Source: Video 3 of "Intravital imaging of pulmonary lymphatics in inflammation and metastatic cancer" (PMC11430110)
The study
The authors use a small suction-stabilised window to film collecting lymphatics and the tissue around pulmonary veins in the lungs of living, anaesthetised, mechanically ventilated mice, and study fluid and cell movement there.

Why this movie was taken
To examine leukocytes in pulmonary lymphatics during acute inflammation induced by bacterial LPS given into the airways, typically imaged 24 h later. The file joins separate clips from different mice. Labels seen: "+ LPS"; cell membranes in red (Rosa26 mTmG) in both clips known here. In one, Xcr1-Venus (green) marks type 1 conventional dendritic cells and Itgax-mCherry (magenta) most dendritic cells and also alveolar macrophages; scale bar 30 µm. In another, Pf4-Cre reporter (green) marks megakaryocytes and platelets; scale bar 50 µm. Other clips may use other reporters (monocyte/macrophage, neutrophil) or untreated controls; follow on-screen labels. Multiphoton microscopy; each clip appears to have its own clock, so times are not continuous across clips.

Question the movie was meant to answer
Which labelled cells, if any, are seen inside the lymphatics in each clip, and how do they behave?

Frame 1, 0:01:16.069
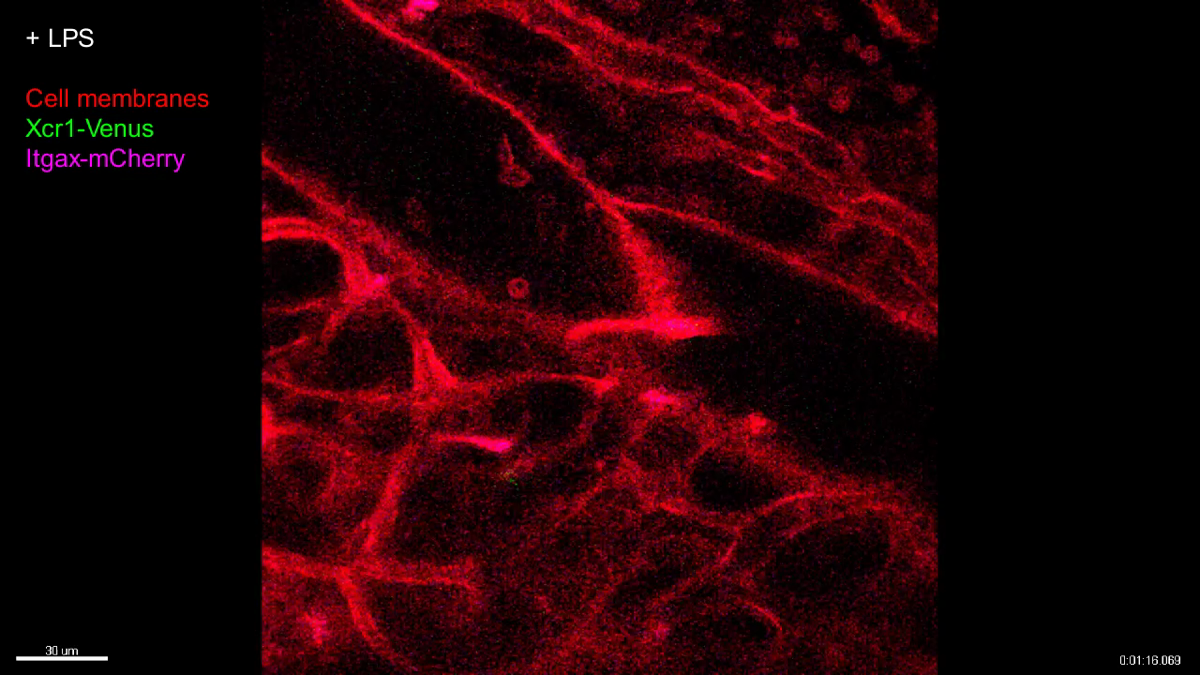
The collecting lymphatic drains fluid and immune cells from the lung beside a pulmonary vein. Its thin endothelial wall encloses a wide lumen that appears dark because lymph has no membranes to label. From one wall a leaflet slants inward to meet a bright band, probably the opposing leaflet or their shared edge, forming an intraluminal valve. The leaflet and the pocket behind it suggest that lymph normally passes from the side holding the cells toward the empty side, with the valve resisting backflow. Alveolar walls border the vessel on one side; on the other, layered tissue separates it from a space containing many small round cells, probably the vein.

LPS inflames the airspaces, and dendritic cells are known to leave inflamed tissue through lymphatics. The clip tests whether Xcr1⁺ type 1 or other Itgax⁺ dendritic cells do so here.

At this moment the lymph carries few cells. A round cell about 7 µm across and a larger, tapered one lie upstream of the valve, with membrane signal but no clear reporter. Itgax-mCherry marks spots in the surrounding tissue, possibly dendritic cells or alveolar macrophages; signal on the valve could be membrane-fluorophore bleed-through. No convincing Xcr1⁺ cell is visible. One frame cannot show flow or valve motion.

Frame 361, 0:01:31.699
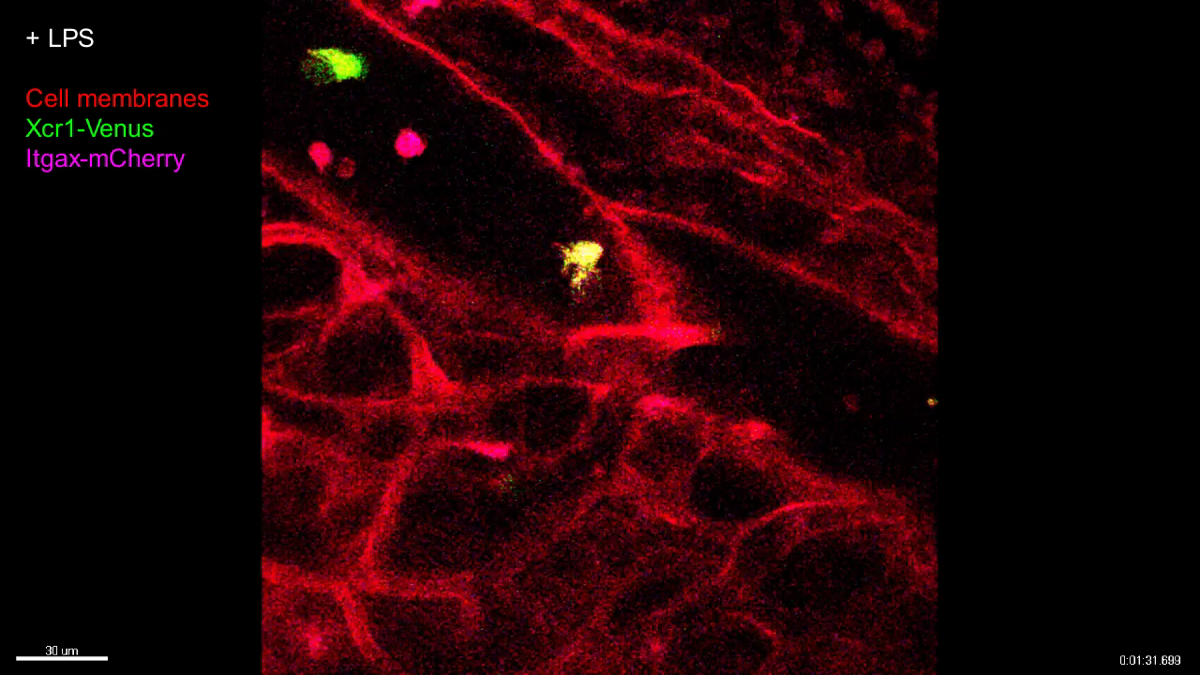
The inflamed lung is now exporting dendritic cells in its lymph: within about 15 s the nearly empty segment upstream of the valve receives successive Itgax-mCherry⁺ and Xcr1-Venus⁺ cells, singly or in small clusters. The first Itgax⁺ cell enters almost at once, at about 1:16.3. The bright Venus⁺ cells are probably type 1 conventional dendritic cells, although some show little mCherry. The cell now beside the leaflet combines Venus with mCherry, fitting an Xcr1⁺ Itgax⁺ cell, although macrophage autofluorescence could look similar. Itgax⁺ cells without Venus could be other dendritic cells or macrophages, and faint membrane-only cells travel among them.

Lymph carries these cells through the valve in the predicted direction. A cluster holding a Venus⁺ and a double-positive cell drifts up to the leaflets by 1:22.6, lies smeared just beyond them within 0.3 s, and has moved well downstream by 1:23.7. A Venus⁺ particle only about 2 µm across, probably a cell fragment, crosses near 1:29–1:30. Cells pause, sometimes slip back a few micrometres, then jump tens of micrometres in a quarter of a second. Crawling leukocytes typically cover only micrometres per minute, so pulsing lymph moves them. The leaflets show no clear opening cycle, so their gap may lie partly outside this plane.

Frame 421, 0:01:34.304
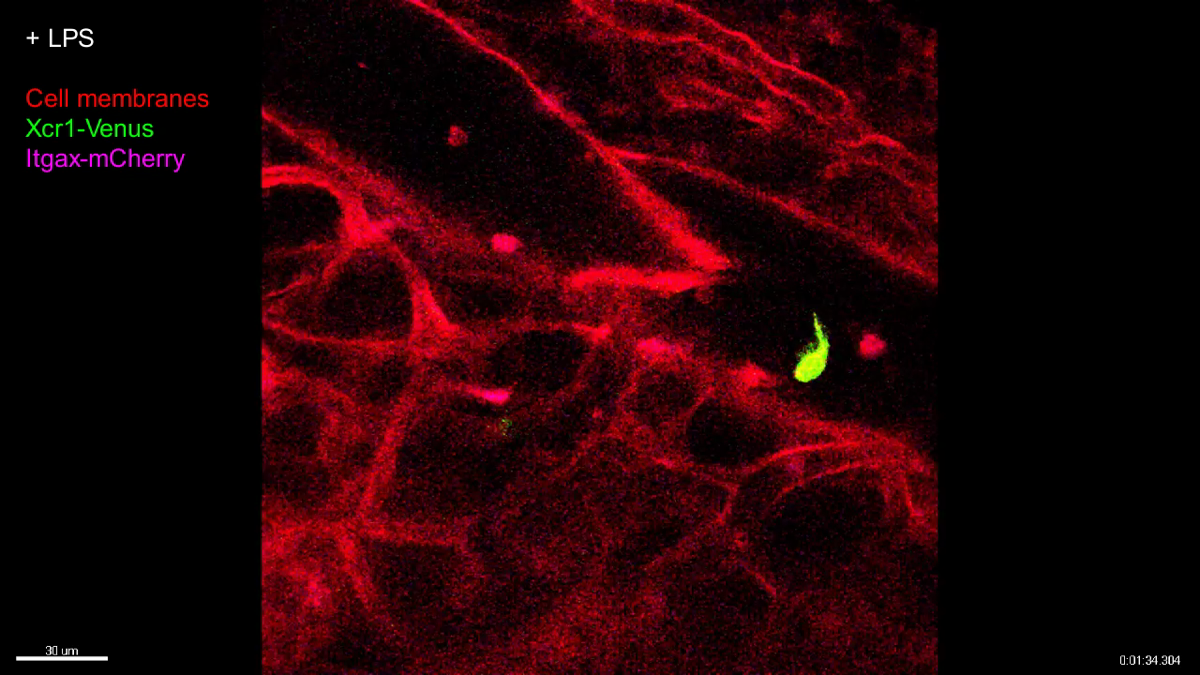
Lymph keeps carrying dendritic cells forward through the valve. In 2.6 s, the Venus⁺ mCherry⁺ cell beside the leaflet leaves downstream, followed by an Itgax⁺ cell without obvious Venus and then a bright Venus⁺ cell. They cross at the leaflet tips, where the Venus⁺ cell is caught and hardly moves for about a quarter of a second.

Flow is pulsatile: the Venus⁺ cell drifts at tens of µm/s, then covers about 90 µm in 0.26 s on its way into the valve, roughly 350 µm/s, before slowing again; the double-positive cell had covered nearly 60 µm in the same time. The narrow outlet accelerates flow, and breathing-driven pressure may supply the pulses, since the surrounding lung shifts too. An Itgax⁺ cell near the wall lags upstream, as expected where lymph moves more slowly.

Downstream, the double-positive cell shows branched processes and the Venus⁺ cell a persistent tail, supporting dendritic-cell identity, although motion during scanning may distort their outlines. The leaflets show no wide opening and no cell returns, consistent with one-way transport.

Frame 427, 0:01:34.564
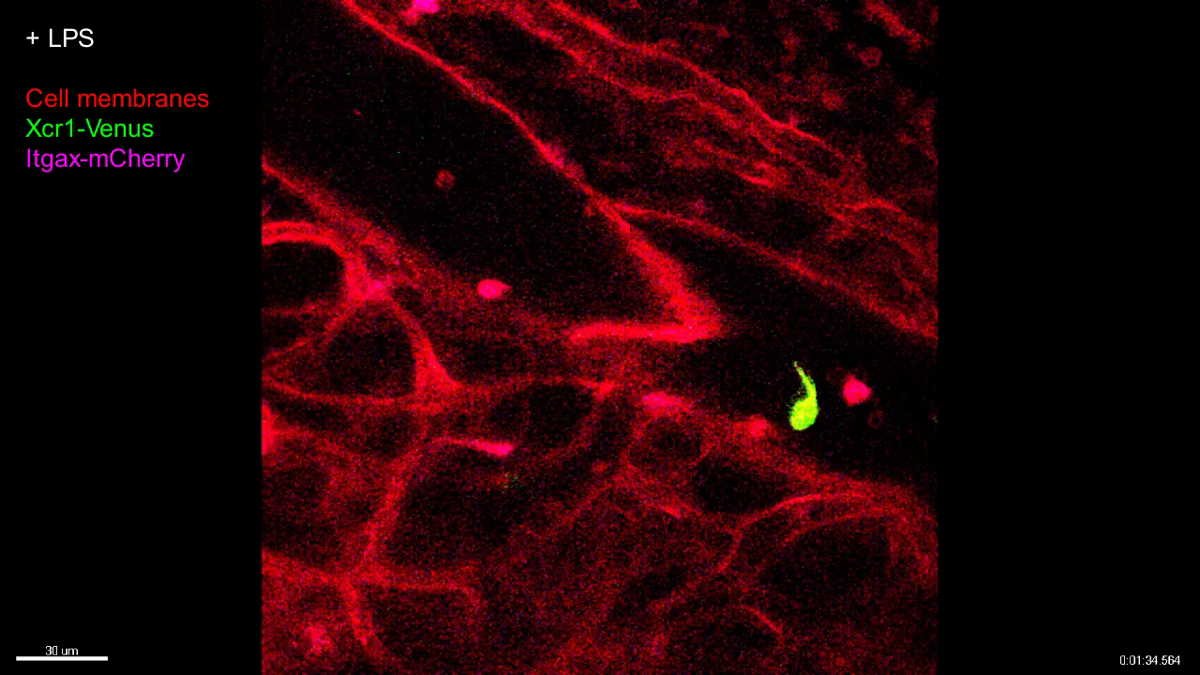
Lymph has briefly paused and slightly reversed, though it is unclear whether the valve closes against it. Over 0.26 s the whole lung moves about 17 µm, probably with ventilation. Relative to the vessel wall, though, the Venus⁺ cell, its Itgax⁺ neighbour and the Itgax⁺ and membrane-only cells upstream all slip back slightly, the Venus⁺ cell by roughly 3–5 µm, or about 10–20 µm/s. Because cells on both sides of the valve move together, lymph is probably carrying them; crawling would be far slower.

The leaflet tips, less clearly joined before, now meet in a continuous bright vertex. Back-pressure pressing them together would do this, but so would the lung's shift bringing a different section of the valve into focus. The two dendritic-lineage cells stay downstream, so the reversal has not undone their passage. Lymph thus oscillates between forward surges, and the valve probably turns that motion into net export. The Venus⁺ cell keeps its curved tail, suggesting real cell shape rather than scan distortion alone.

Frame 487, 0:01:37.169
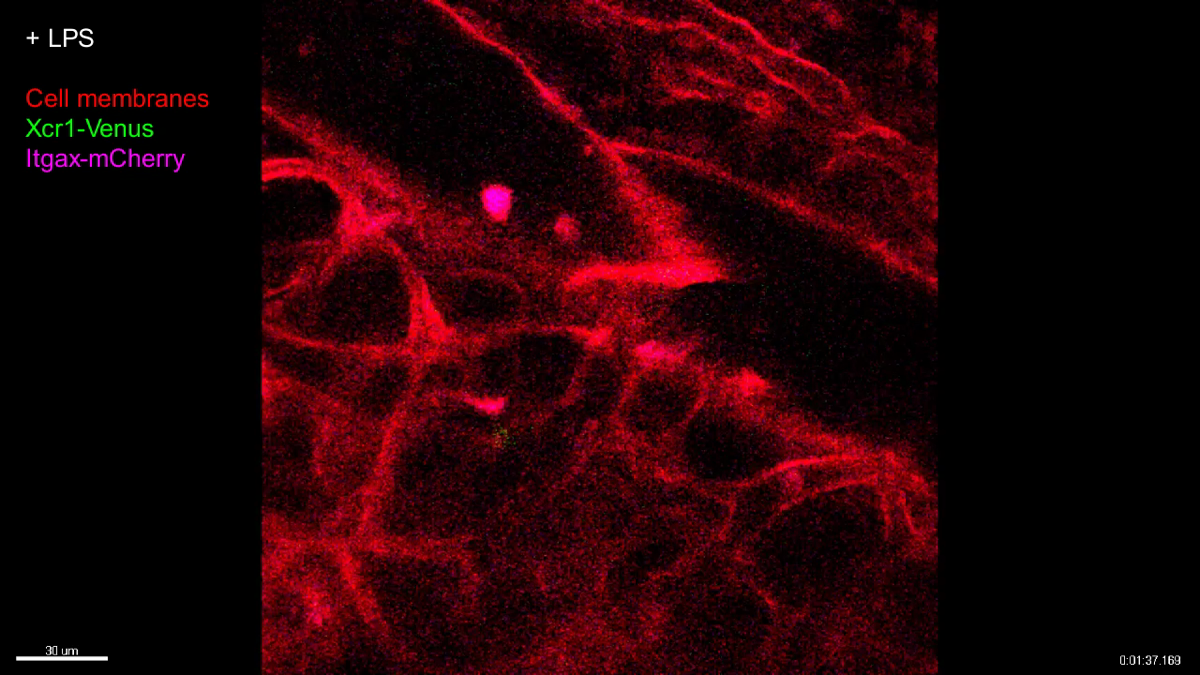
Lymph resumes forward transport, clearing one group of cells past the valve and bringing in another. Within about a second and a half the Xcr1-Venus⁺ cell leaves downstream, changing outline as it goes. A membrane-only cell nears the leaflets, and a similar one then appears beyond them a quarter of a second later, probably the same cell after crossing.

Flow remains intermittent. An Itgax⁺ pair without obvious Venus enters upstream, nearly pauses relative to the wall for about 0.4 s, then surges roughly 60 µm in half a second. Its dimmer member now pulls ahead of the brighter one, as expected if they lie in lymph layers moving at different speeds. Such speeds imply passive carriage. The pair could be other dendritic cells or macrophages, so export is not restricted to Xcr1⁺ cells.

The sharp leaflet vertex returns whenever the lung reaches a similar position, even while a downstream cell keeps advancing, so it is not a reliable sign of valve closure: ventilation may simply bring a different valve section into focus.

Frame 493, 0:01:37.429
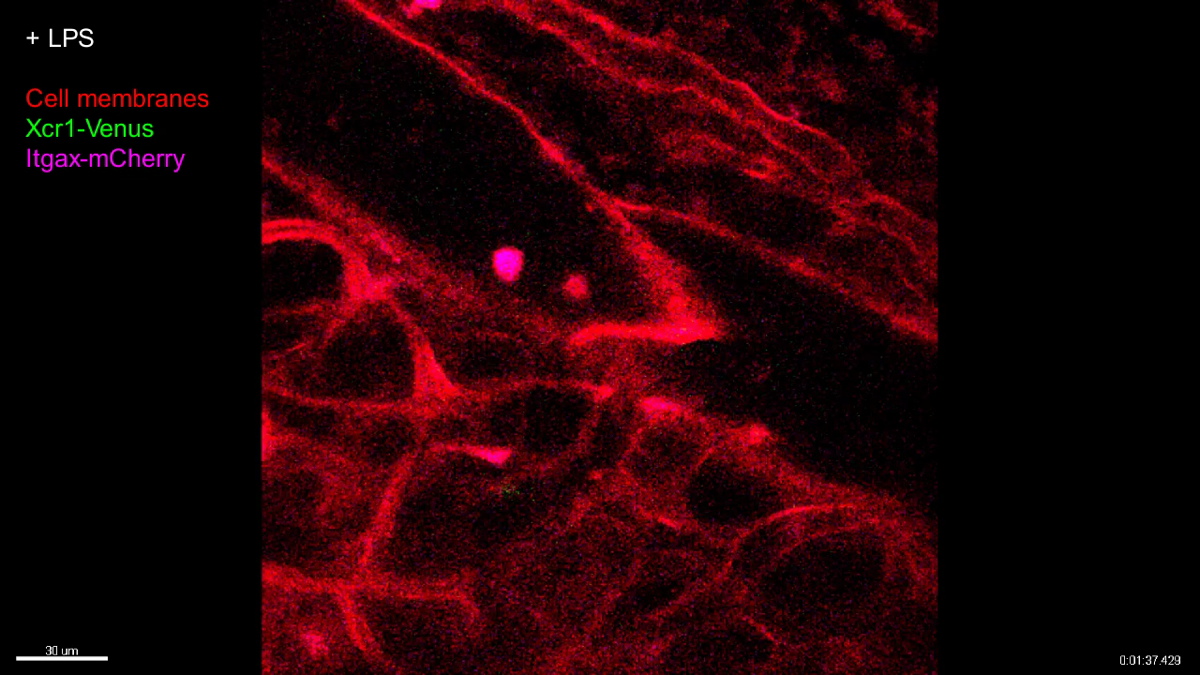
Lymph has almost stopped again, leaving the Itgax⁺ pair waiting just upstream of the valve. The whole lung moves about 18 µm in 0.26 s, probably with a ventilator breath, and both cells ride along with the vessel. Relative to the leaflets they gain only about 3 µm, close to the uneven shift of the tissue itself, whereas the preceding surge carried them about 60 µm in half a second. Their spacing stays near 24 µm, so the dimmer cell no longer pulls ahead, as expected when lymph is nearly still and its layers stop sliding past each other. Both cells stay rounded, with no Venus and no sign of gripping the wall.

The leaflets still converge on a joined, now sharper vertex. Brief closure would fit the stall, but a steadier or different focal section would look the same. An Itgax⁺ cell carried into view lies outside the lymphatic wall, in the tissue toward the probable vein, so it is not a new arrival in lymph.

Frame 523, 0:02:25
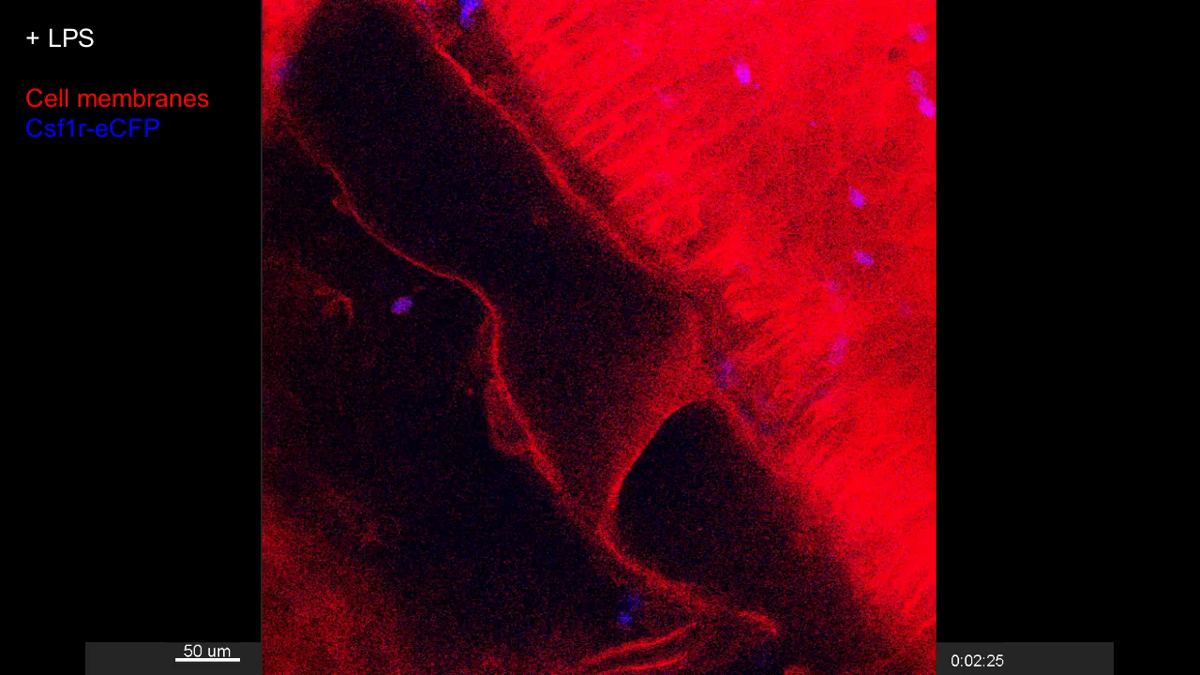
Before the cut to another mouse, lymph carries one more Itgax⁺ cell through the valve. The leading, initially dimmer member of the pair travels about 40 µm past the leaflet tips in 0.26 s, pauses, then advances again, and a membrane-only cell ahead moves with it. Since the leaflet vertex looks joined throughout, it is a poor guide to closure, and the cell probably crossed out of plane or between samples. Its brighter partner reaches the leaflet and is lost from view, while another Itgax⁺ cell enters upstream.

The new LPS-treated lung carries Csf1r-eCFP, a reporter of monocytes and macrophages that can also mark some neutrophils. Its positive cells lie in tissue outside the lymphatic wall, many within striated tissue that is probably the pulmonary vein's cardiac-muscle sleeve. The lumen holds no clear Csf1r⁺ cell on either side of a curved valve leaflet, so this frame shows no monocyte or macrophage export, though cells could still pass later.

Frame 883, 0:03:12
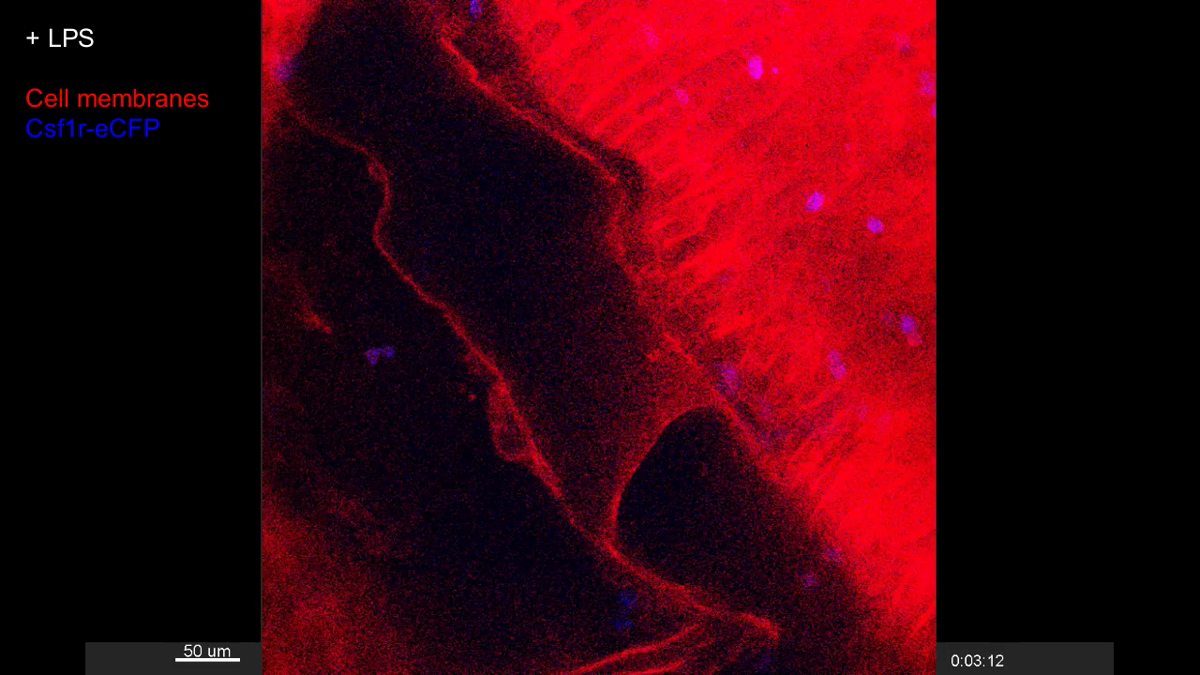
Inflamed-lung lymph does carry Csf1r⁺ monocyte/macrophage-lineage cells, and one lingers near the lymphatic wall before the flow takes it. The cell appears near the wall facing the striated tissue at about 0:02:46 and creeps toward the valve, about 70 µm in 9 s or 8 µm/s, too fast for crawling. Membrane-only cells pass it meanwhile. Between 0:02:57 and 0:02:58 it jumps about 80 µm to the valve, lies beside the leaflet base, and is gone by 0:03:00. The authors label this an interaction with lymphatic endothelium. Slow creep, overtaking neighbours and abrupt departure fit rolling or brief tethering followed by release; slow near-wall lymph is the alternative, since a gap sometimes seems to separate cell from wall.

More Csf1r⁺ cells follow. Between 0:03:05 and 0:03:08 positive cells lie upstream, at the leaflet edge and then beyond it, so at least one probably crosses. Membrane-only cells and a clump also pass, while most Csf1r⁺ cells stay in surrounding tissue.

Sharp kinks come and go at the same level on both lymphatic walls, moving neighbouring tissue with them. They therefore probably record breathing or heartbeat shifting the whole lung during a scan, rather than the lymphatic being squeezed.

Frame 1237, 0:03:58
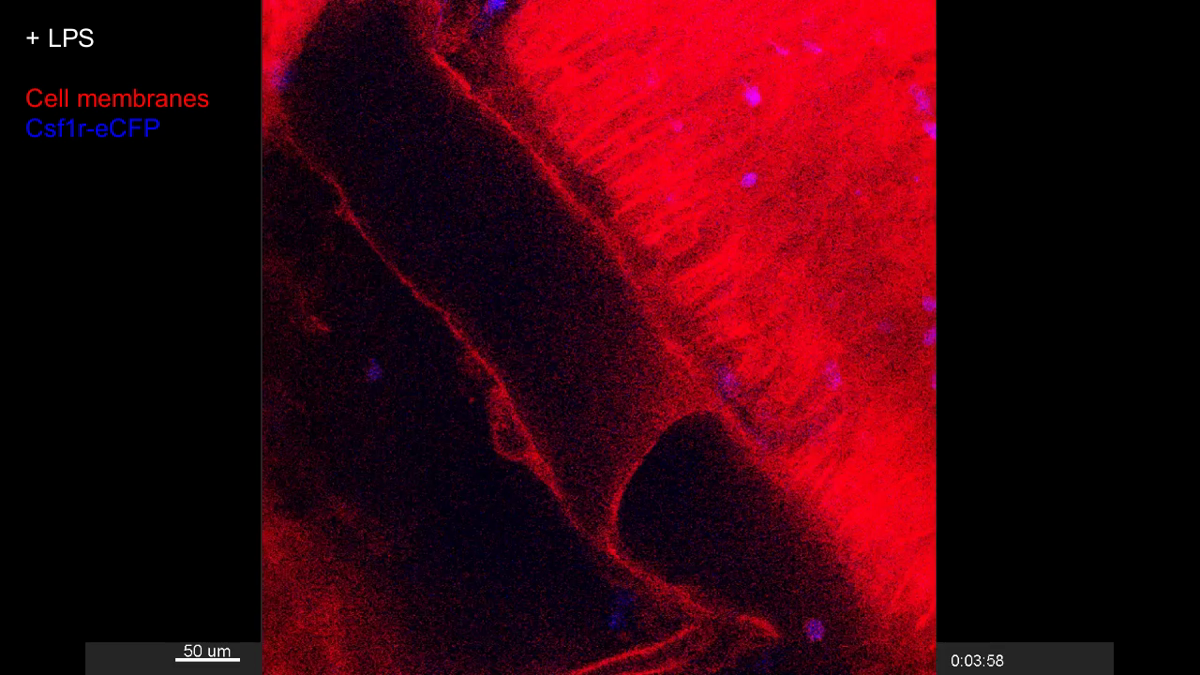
Lymph carries a Csf1r⁺ cell through the valve, after it first lingers near the wall. A membrane-only streak, probably a fast cell smeared by scanning, passes at about 0:03:20, and another long streak spans the leaflet at 0:03:23. A round Csf1r⁺ cell then appears near the venous-side wall and creeps at about 10 µm/s until 0:03:27. It speeds up, stalls beside the leaflet at 0:03:31–0:03:33, and within the next 0.7 s lies some 70 µm on, in the pocket beyond. It stays there for several seconds, then moves off downstream by about 0:03:40. Lymph clearly carries it at the end; the slow approach resembles the earlier wall-lingering cell and could be brief tethering or slow near-wall flow.

Other Csf1r⁺ cells share the lymph: a small one hovers at the leaflet line, appearing on either side, and a round one is already downstream. Csf1r⁺ cells are thus not consistently a minority here. By 0:03:43 the lumen looks empty. From about 0:03:46 a positive cell again sits downstream near the venous side, shifting a few tens of micrometres, so local lymph is slow or the cell tethers.

Two Csf1r⁺ cells beside the lymphatic stay put, probably tissue-resident, while others toward the vein shift, perhaps by rolling in the vein or with tissue motion.

